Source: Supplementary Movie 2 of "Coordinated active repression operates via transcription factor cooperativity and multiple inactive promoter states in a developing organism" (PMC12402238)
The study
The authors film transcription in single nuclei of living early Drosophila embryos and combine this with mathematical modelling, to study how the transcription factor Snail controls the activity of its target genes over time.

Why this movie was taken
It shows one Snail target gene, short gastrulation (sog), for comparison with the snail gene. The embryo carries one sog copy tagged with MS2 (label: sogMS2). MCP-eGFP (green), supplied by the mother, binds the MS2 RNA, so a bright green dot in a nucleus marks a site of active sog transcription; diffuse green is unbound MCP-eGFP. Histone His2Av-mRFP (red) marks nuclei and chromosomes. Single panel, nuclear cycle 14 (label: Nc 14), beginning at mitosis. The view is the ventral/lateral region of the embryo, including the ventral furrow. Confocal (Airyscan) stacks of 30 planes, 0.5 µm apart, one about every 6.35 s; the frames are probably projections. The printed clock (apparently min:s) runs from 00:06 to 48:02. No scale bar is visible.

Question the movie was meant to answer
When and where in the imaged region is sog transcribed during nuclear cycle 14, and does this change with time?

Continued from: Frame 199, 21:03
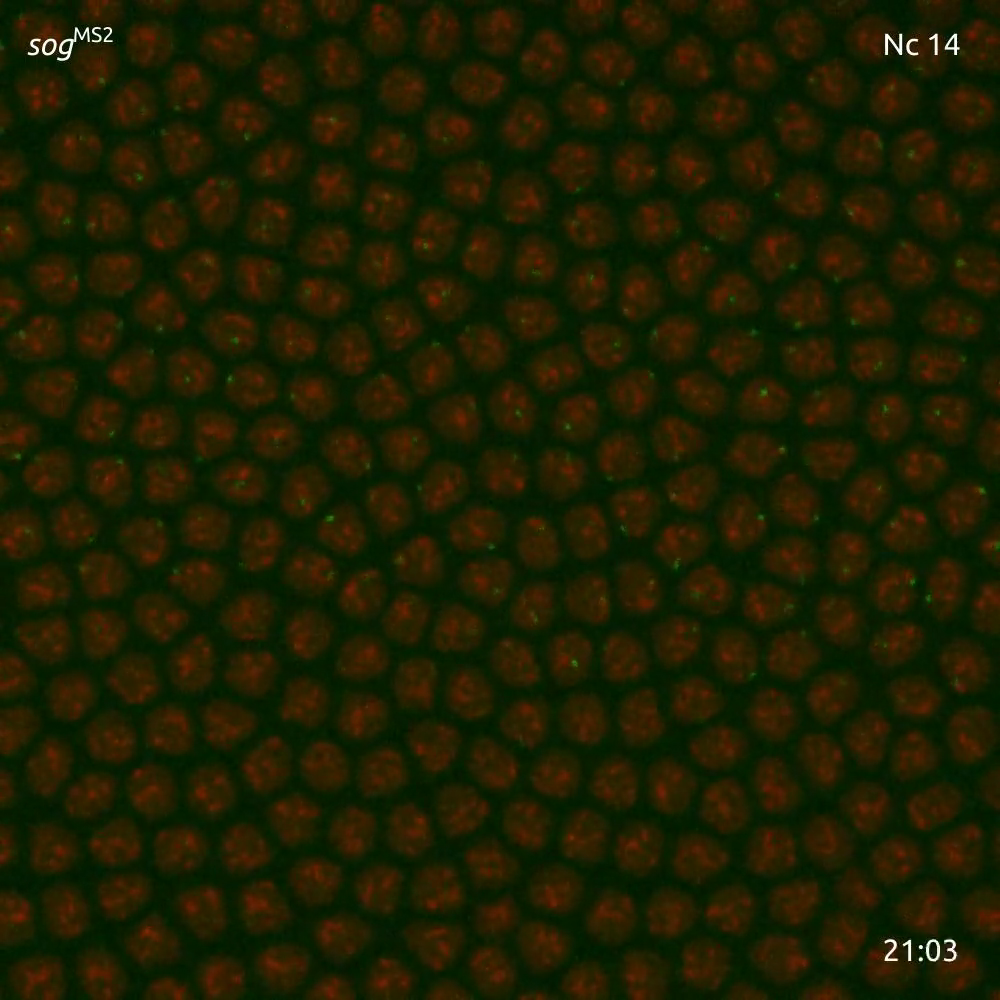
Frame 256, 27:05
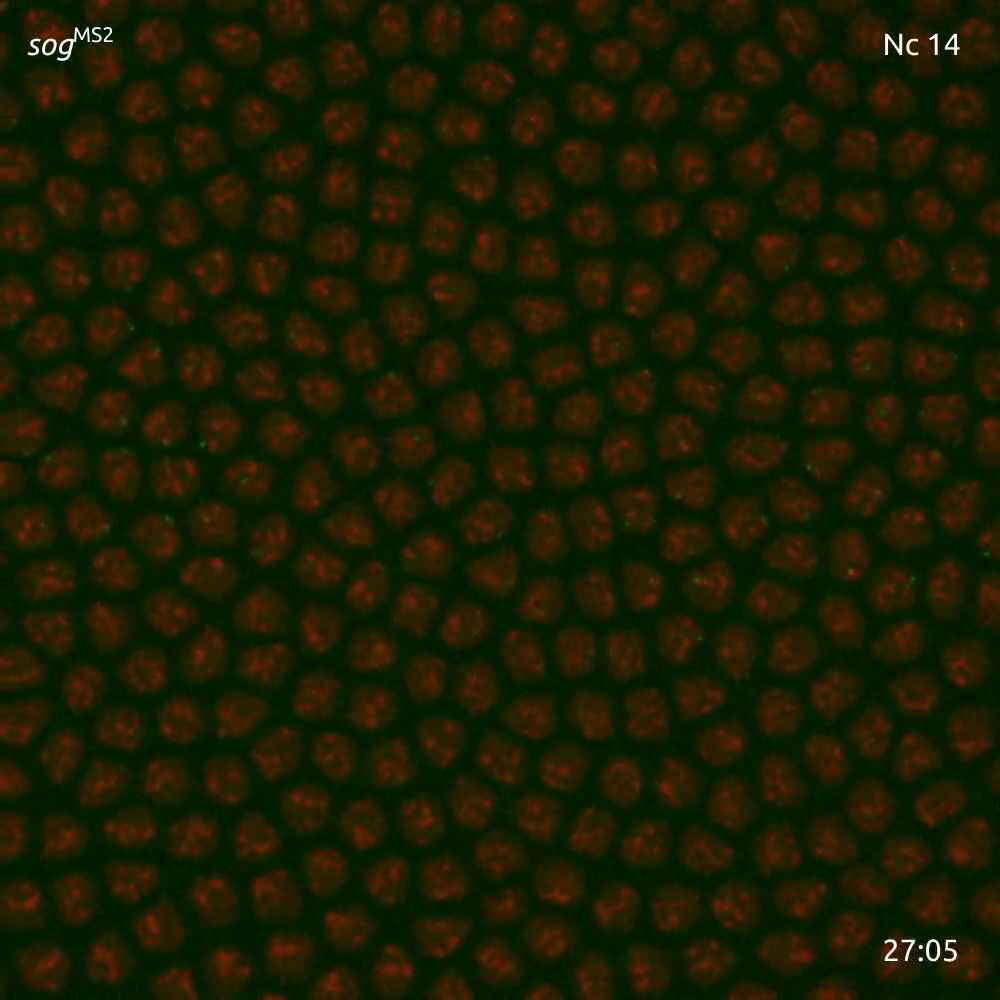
The nuclei keep reducing sog output, and the active band is being eroded from both sides; lit nuclei have halved, to about a quarter of those in view. Beside the early-quiet flank the edge of silence has advanced by about two more rows, the same pace it has held since about 09:00. Silence there is now about nine rows deep. A front that moves steadily through nuclei that had been firing is what accumulating Snail would produce across the mesoderm, which modestly strengthens the idea that this flank is ventral. In models of other embryos the mesoderm spans about nine cells on each side of the midline (PMC8896829). No furrow has formed to confirm it.

On the other flank the loss is faster and more diffuse: MS2 dots have almost vanished over some four or five rows. The surviving sites are also fainter. Snail should not silence neurogenic ectoderm, so this second decline needs another cause, perhaps fewer initiations as Dorsal or Zelda input weakens, or sites shifting in depth as nuclei elongate. Diffuse MCP-eGFP has dimmed only slightly, so depletion or bleaching is unlikely to explain it alone.

His2Av-mRFP shows intact, angular interphase nuclei throughout, narrower than at 15:01, so mitotic compaction is not shutting sog off.

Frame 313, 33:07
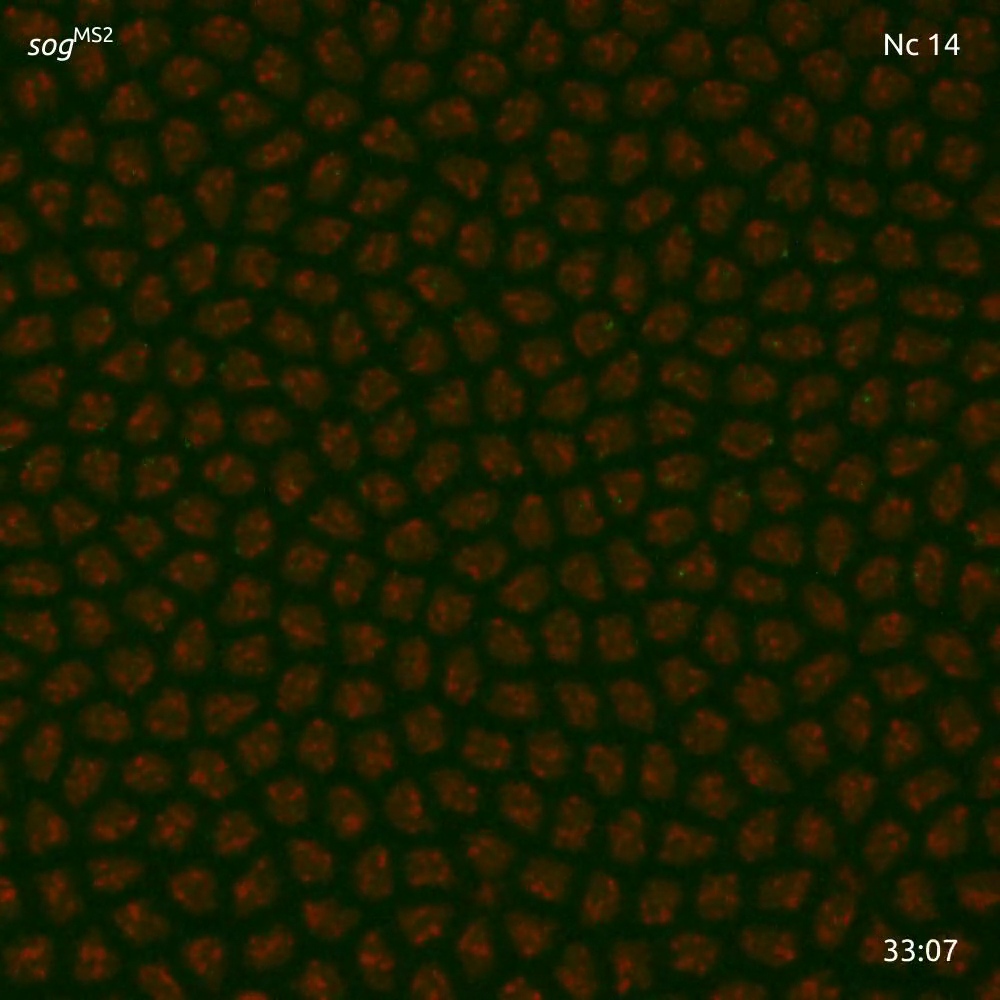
The nuclei now transcribe sog only in a weak remnant, and the steep decline has levelled off: lit nuclei fall from about a quarter to a sixth of those in view. Faint MS2 dots still lie within the former active band, where about half the nuclei in the best rows stay lit, while both flanks remain nearly silent. One site strengthens around 31 min, is still visible about a minute later, and is undetectable by 33:07, as a burst of a few polymerases might be, although movement in depth could mimic it. Several others stay lit for more than three minutes, so some promoters are still initiating often rather than only flashing. These sites show that MCP-eGFP can still report transcription, so its depletion or bleaching cannot fully explain the loss, though weak sites may be missed.

With so few sites, small shifts of the band's edges are unreliable, so this interval adds little about which flank is ventral.

The nuclei have become more elongated and irregular in cross-section without shrinking further, probably through being squeezed as cellularization proceeds. The layer drifts only about a third of a nuclear width, and no furrow yet marks the mesoderm.

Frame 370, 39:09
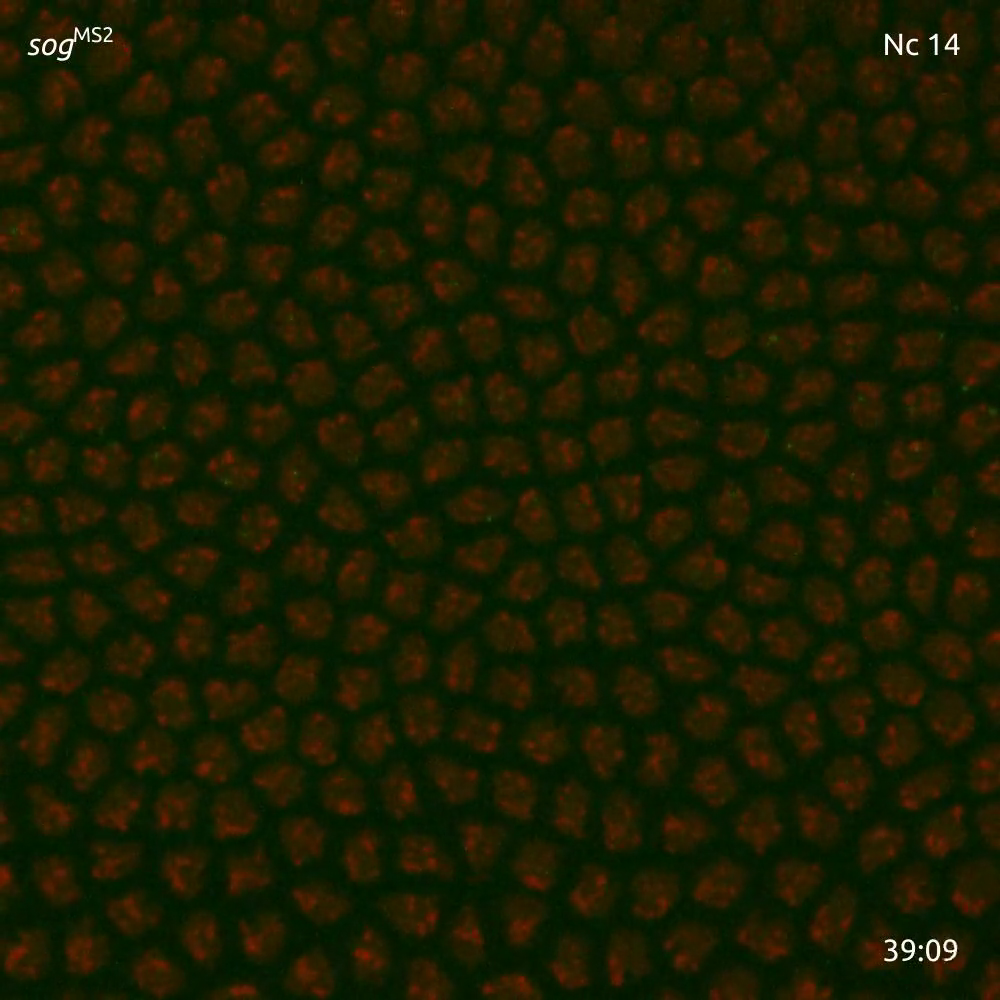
The nuclei are letting sog sink further after a short plateau. Lit nuclei hold at roughly a fifth of those in view, and perhaps rise slightly, until about 36 min, then drop to about one in eight by 39:09. The remaining weak MS2 dots stay in the former active band, while both flanks remain almost silent. Near the fading flank, one site appears lit from about 36 to 37 min, then fades and is undetectable by 39:09, again suggesting a burst, though movement in depth could hide it; other sites in the band stay lit for three minutes or more. That nearly all of them lie inside the band suggests the spatial restriction persists, but dots this few cannot separate Snail repression from low Dorsal.

Some nuclei show several faint specks. One tagged copy, even once replicated, gives at most two sites, so some are probably released RNAs or noise, and the true residue may be even lower.

The layer drifts by about a quarter of a nuclear width, with no furrow. In other embryos the mesoderm usually folds later, near the end of cellularization, so the ventral side is still unconfirmed.

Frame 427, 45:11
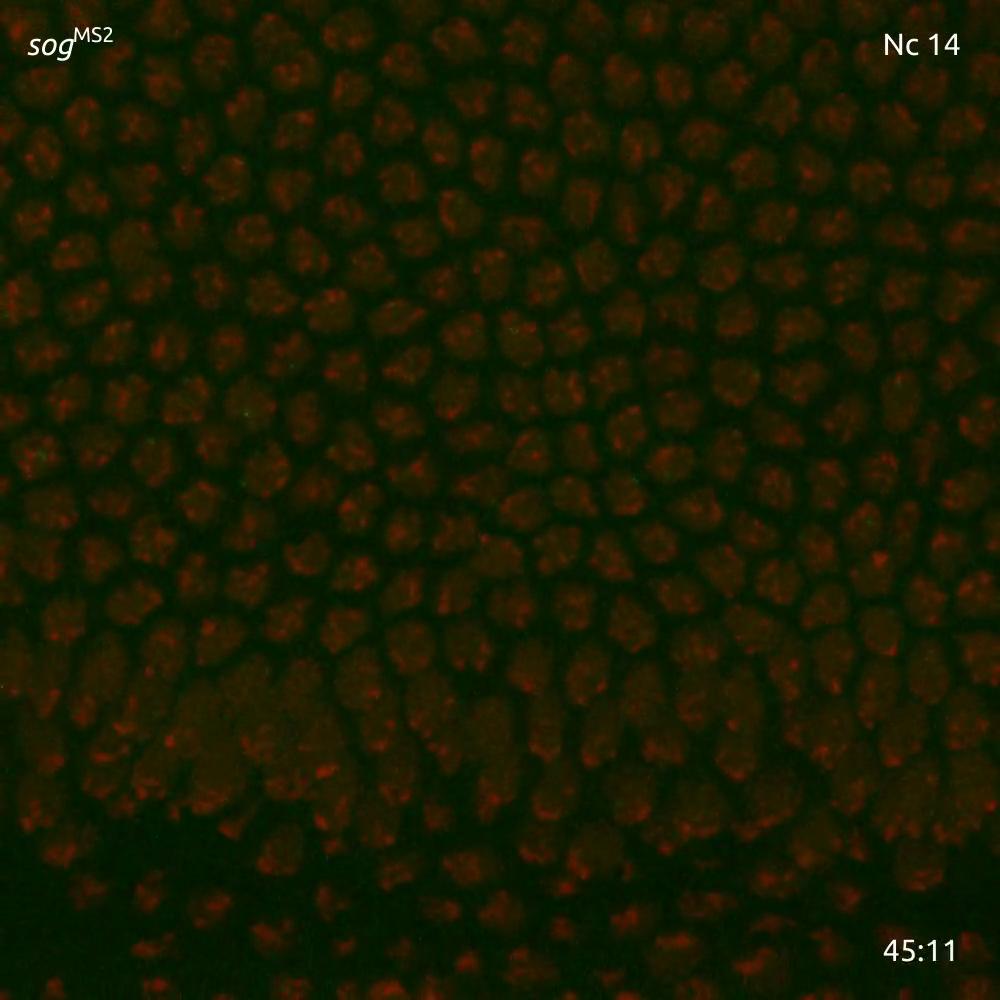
The mesoderm now appears to be folding, which finally marks the ventral side. From about 42 min, nuclei on one flank become tilted, elongated and overlapping, first at one end of the fold and then along its length. By 45:11 those nearest the edge show only scattered His2Av-mRFP fragments, probably because they are sinking out of the imaged stack rather than breaking up. In other embryos, Snail and Twist drive apical actomyosin constriction while nuclei move inward; neither is labelled here.

The folding side is the flank that went quiet first. Following nuclei through the drift, those now tilted or at the fold's edge had mostly lost sog by about 15 min, the outermost by about 10 min. Snail repression in the mesoderm therefore explains the early shutdown well, while the flank that faded more gradually lies away from the fold, toward sog's dorsal side.

The lateral nuclei stay rounded but shift about one and a half nuclear widths away from the fold, the opposite of a simple inward pull. The ventral nuclei move the same way, faster, and crowd against them, so the embryo is probably rolling as it folds. Fewer and fainter sog MS2 dots remain, in the former active band, with none convincing in the fold.

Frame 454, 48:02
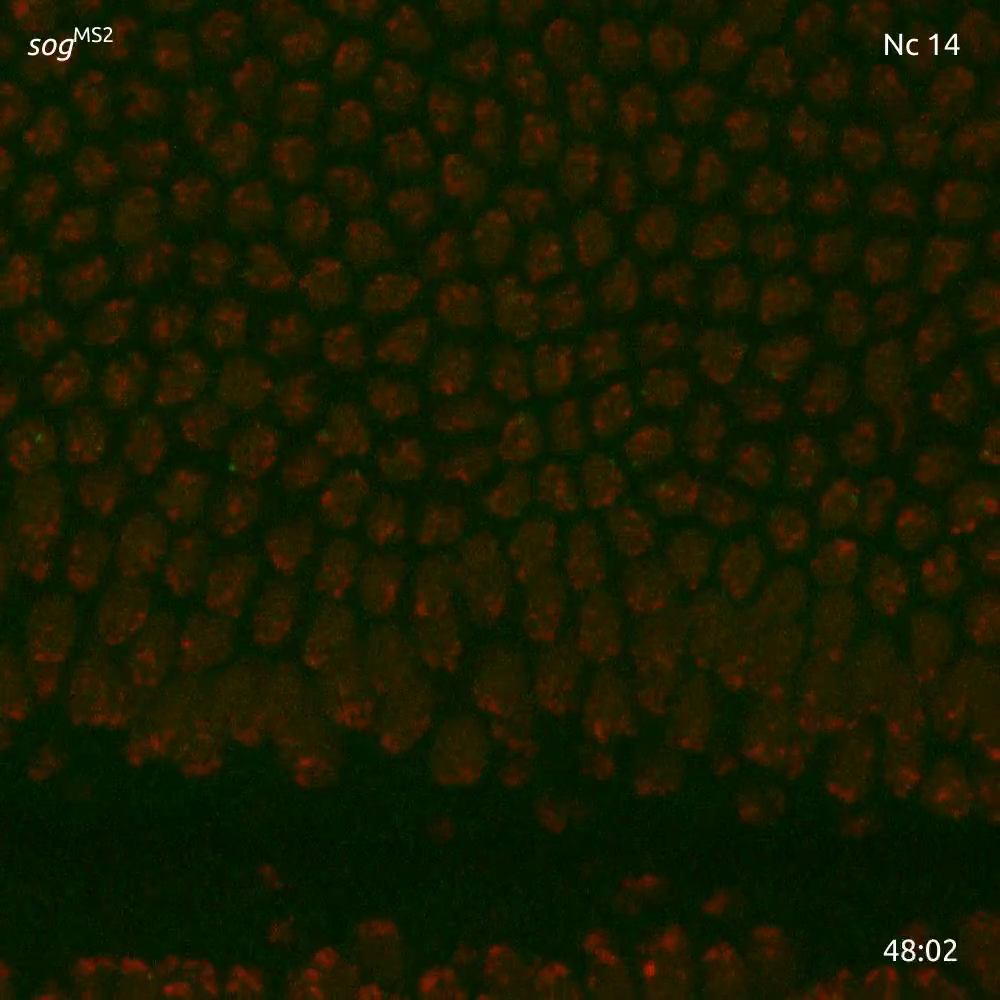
The mesoderm is sinking into the ventral furrow, which now runs between two rows of flanking cells. His2Av-mRFP fragments vanish from its floor, first at one end, until a nearly nucleus-free trough spans the field by about 46:40. Nuclei of the opposite bank then stand out along its far side. This supports sinking rather than nuclear breakup, and confirms this flank as ventral.

One or two more lateral rows have become tilted and elongated as cells probably bend over the lip. The most lateral nuclei still move away from the furrow by about three quarters of a nuclear width, the shift dwindles to almost nothing several rows from the lip, and nuclei closer in stand still or edge toward the furrow. The layer is therefore stretching: invagination probably tugs on neighbours while the embryo rolls.

The few weak sog MS2 dots lie about six rows from the lip, in what is probably the ectoderm nearest the mesoderm, and one stays lit for at least two minutes. The rows between them and the lip, silent for sog, may be mesoderm still to enter. This fits sog's restriction to neurogenic ectoderm after Snail represses it ventrally, though sunken nuclei can no longer be scored.

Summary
These nuclei finish their thirteenth division in a wave that converges on the centre, ending by 00:44. His2Av-mRFP shows sister sets packing, then swelling and decondensing by about 02:30, while the layer spreads and recoils. sog stays silent until about 05:00, probably while activators rebind and nascent RNA accumulates. A third of nuclei carry an MS2 dot at 06:01 and three quarters by 07:56. On one flank the outermost rows fire weakly and are dark by 15:01. Silence then advances from there at about two rows per six minutes until about 27 min, through nuclei that had fired strongly. The opposite flank fades more gradually, leaving a central band by 21:03 and a weak remnant after 33:07. From about 42 min the ventral furrow forms on the early-quiet flank, so the nuclei that shut sog off first are the mesoderm.

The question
Mostly answered. sog is off through mitosis and early interphase, begins around 05:00, is widespread by 07:56–08:59, then declines to sparse activity. Most presumptive mesoderm nuclei do fire: the most ventral weakly and briefly, stopping by about 10 min, those farther out strongly, stopping in turn until about 23–27 min. The silent zone ends up about nine rows deep, close to the nine mesodermal cells on each side of the midline used in a model of other embryos (PMC8896829). The ectoderm just beyond it keeps firing longest, with a few sites about six rows from the furrow lip at 48:02.

In other work Snail directly represses sog in ventral cells (PMC11993255). In the study's companion movie of another embryo, snail itself is transcribed from about 5 min and fades between about 14 and 23 min of cycle 14, early enough to supply the repressor. Snail's role here is still inferred: neither Snail protein nor a mutant is shown. Sunken nuclei cannot be scored, and depth or modest bleaching could exaggerate the late decline.

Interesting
First, sog declines in lateral nuclei too, starting farthest from the furrow and without a sharp front. Falling Dorsal or Zelda input, or promoter-wide slowing, could explain it. I am fairly sure of the dimming, less of the cause. Filming a constitutive MS2 gene alongside labelled Dorsal, and measuring burst frequency, would separate regulation from bleaching.

Second, the nuclear layer spreads during anaphase and contracts from about 01:30 to about 03:40. Spindles may push outward and a strained actin cortex pull back. The movement is clear, the forces are not. Labelled tubulin, actin and myosin, with acute inhibition or laser cuts, would test this.

Third, one daughter trails chromatin at 01:03 and seems to reabsorb it by 02:32, though it decondenses late. An attached lagging arm is likely, based on one nucleus. Labelled kinetochores and nuclear envelope, with tracking through cellularization, could show whether such nuclei are retained and transcribe normally.

